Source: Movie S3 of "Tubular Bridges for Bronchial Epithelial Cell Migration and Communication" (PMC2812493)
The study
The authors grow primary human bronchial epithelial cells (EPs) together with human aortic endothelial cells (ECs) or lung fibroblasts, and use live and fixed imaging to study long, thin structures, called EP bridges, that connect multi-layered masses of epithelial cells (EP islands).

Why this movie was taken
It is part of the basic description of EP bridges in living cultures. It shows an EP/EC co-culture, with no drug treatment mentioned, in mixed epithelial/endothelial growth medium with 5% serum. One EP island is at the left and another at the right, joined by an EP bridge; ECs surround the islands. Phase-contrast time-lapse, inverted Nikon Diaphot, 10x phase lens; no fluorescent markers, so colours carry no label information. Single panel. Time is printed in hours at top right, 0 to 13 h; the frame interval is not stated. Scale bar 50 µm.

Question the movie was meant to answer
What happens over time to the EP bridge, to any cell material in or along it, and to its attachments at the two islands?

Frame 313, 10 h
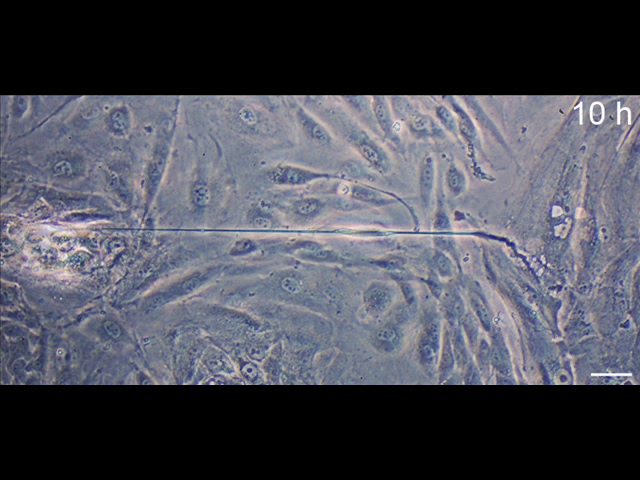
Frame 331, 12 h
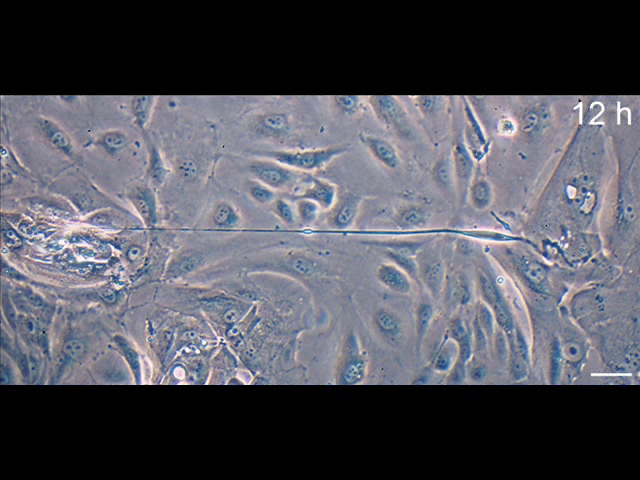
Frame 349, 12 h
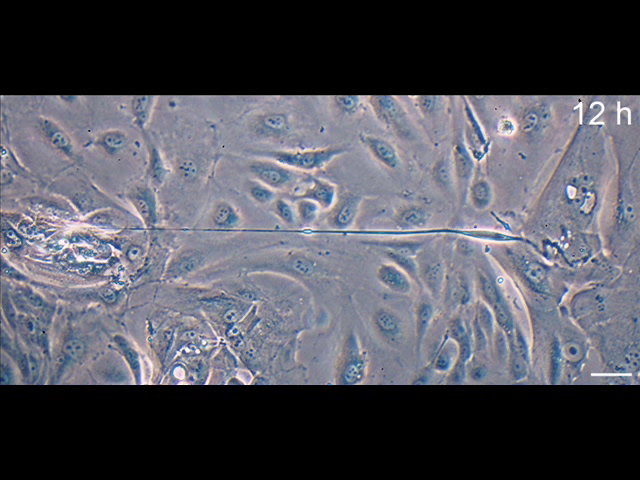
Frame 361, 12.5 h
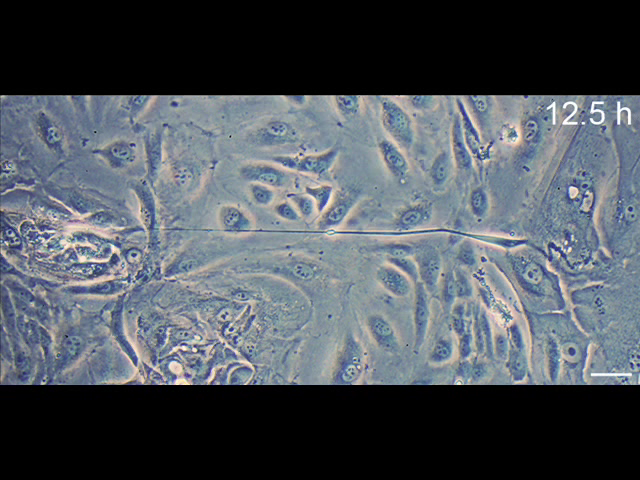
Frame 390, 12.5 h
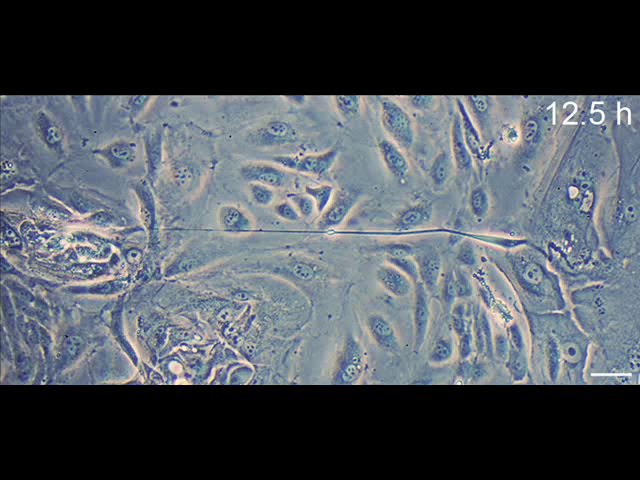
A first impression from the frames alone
Sharp boundary between a faint thread and a thick section: the bridge may be a thin core with a cellular sleeve that slides along it. Seen: at 12 and 12.5 h a small hollow-looking, diamond-shaped bead marks an abrupt change from a very thin, faint left span to a thick, dark, haloed section. Bead and boundary move together about 30 µm toward the far end in half an hour. Inference: this looks like the rear edge of cell bodies sliding along a residual core thread, rather than one homogeneous cable. The core could be a membrane tether, a keratin/actin remnant, or matrix. The notes treat the bead as a tail mark and do not propose a two-part bridge.

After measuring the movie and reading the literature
Moving bead divides faint and strong bridge sections
On one bridge between two clumps of airway cells, a small bead travels behind a migrating cell and the bridge looks fainter behind it than ahead of it; this could be the cell's trailing end, but the movie cannot show that the bridge is an inner thread with a sliding cellular sleeve.

The sleeve-on-a-core idea needs three things: a thread that stays still, that continues inside the thick part, and that is not simply cell. None is shown. The only one testable here, stillness, gave a result no better than background, although the same method found the bead. No label or electron microscopy across a bead exists for this bridge.

What is seen: two airway-cell islands are joined by a bridge along which a spindle-shaped cell moves right. The movie is 14 pictures, each repeated, so the quoted interval is two time points. Between them a hollow-looking bead moves 22-23 px, about 28-29 µm, a shift the background does not share. A smaller bead, probably the same one, is present at 10 h, so it was found at 3 of 14 time points. The paper's sharper still of 10 h shows a thin line on its left and a double-contoured section from it to the spindle.

The "sharp boundary" holds less well. In wide windows the bright halo is 2.8 and 4.6 times stronger on the right at 12 and 12.5 h, above bead-free placebo points (at most 1.6 times). Close to the bead only 12.5 h exceeds placebo; at 12 h the difference (2.0 times) matches a bead-free point at 9 h (1.9 times). Dark-line depth and width do not separate from placebo. At none of three time points was the bead the largest step on the line. So the bridge looks stronger ahead of the bead, but neither an abrupt edge nor a change in thickness is proven.

In Movie S5, beads glide along a bridge and merge. Of nine bead measurements, three separate unequal stretches in both windows, in either direction, two depend on the window and four do not. A moving bead therefore need not be a cell's rear edge. In Movie S7 one retracting free end looks like a bright club, which fits the rear-end reading.

The source paper describes cells stretching an elastic tube, sheath-like exits, multi-cell bridges and moving blebs, but in the text I read not a travelling boundary. An intermediate-filament core is known in urothelial nanotubes.

My reading, inferred for this one bridge: trailing end of the migrating cell or a partner (about 45%), only slightly ahead of a vesicle-like or pearling swelling (about 40%). The core-and-sleeve model remains possible at about 8%. Membrane, keratin and actin staining or electron microscopy across a bead would settle it.

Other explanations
1) A vesicle-like or pearling swelling sliding along one continuous cable, contrast difference secondary (about 40%). For: moving, coalescing beads in S5, where contrast changes vary in sign or are absent; the paper's Fig. 3A moving bleb and its Golgi-positive swellings. Against: the sharper 10 h still shows a change in structure at the bead.
2) Residual core thread with a cellular sleeve sliding on it (about 8%). For: a thin line persists behind the bead, and urothelial nanotubes can have an intermediate-filament core. Against or missing: nothing shows that the thread is cell-free, continues inside the thick part or stays still. Stationarity test: best thin-span shift -13 px, r 0.35, no better than background (-19 px, r 0.36), while the same method found the bead at +22 px. The paper states that all bridges contain F-actin and microtubules.
3) Focus, height or background effect plus a bead (about 7%). For: phase halo depends on height above the cells, the left span overlies textured epithelium, and a bead-free placebo at 9 h gave a 1.9x near-window difference. Against: the wide-window contrast stays with the bead at 12 and 12.5 h.

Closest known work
Nearest, opened: PMC2812493 (source). Same: this bridge type, moving blebs, cells migrating in elastic tubes, sheath-like ends. Differs: no travelling boundary described; its geometry is cells inside a tube, not a sleeve on a core. Left as new: only the unremarked contrast difference that goes with a moving bead, on one bridge.
PMC6244236 (opened at passages): urothelial tunnelling nanotubes with an intermediate-filament core wrapped by microtubules. Same: a filament core in a cell-cell tube. Differs: other cells, no moving bead or sleeve in the passages read.
PMC9786993 and PMC11187097 (abstracts only): migrating cells leave thin retraction fibres with vesicle-like swellings. Same: thin residue with beads behind a cell. Differs: not a suspended bridge between islands.
No paper with a core-sleeve epithelial bridge appeared in 4 searches, which cover titles and abstracts only.

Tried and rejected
A single-column thickness trace of the whole bridge was too noisy against the cells beneath. The sliding step test did not make the bead the largest step at any of 3 time points. Tracking marks on the thin span to ask whether the thread is still failed its background control. A possible second faint mark at about 185 px (12 h) and 208 px (12.5 h), which would imply that the thin thread itself moves and so would count against a still core, was seen by eye only; peak detection did not find it at either position (nearest 191 px at 12 h and 221 px at 12.5 h). A proposed 9 h bead near x 153 was dropped because it lies over the island edge. The line at 13 h could be bridge remnant or endothelial cell edge, so it was not used.

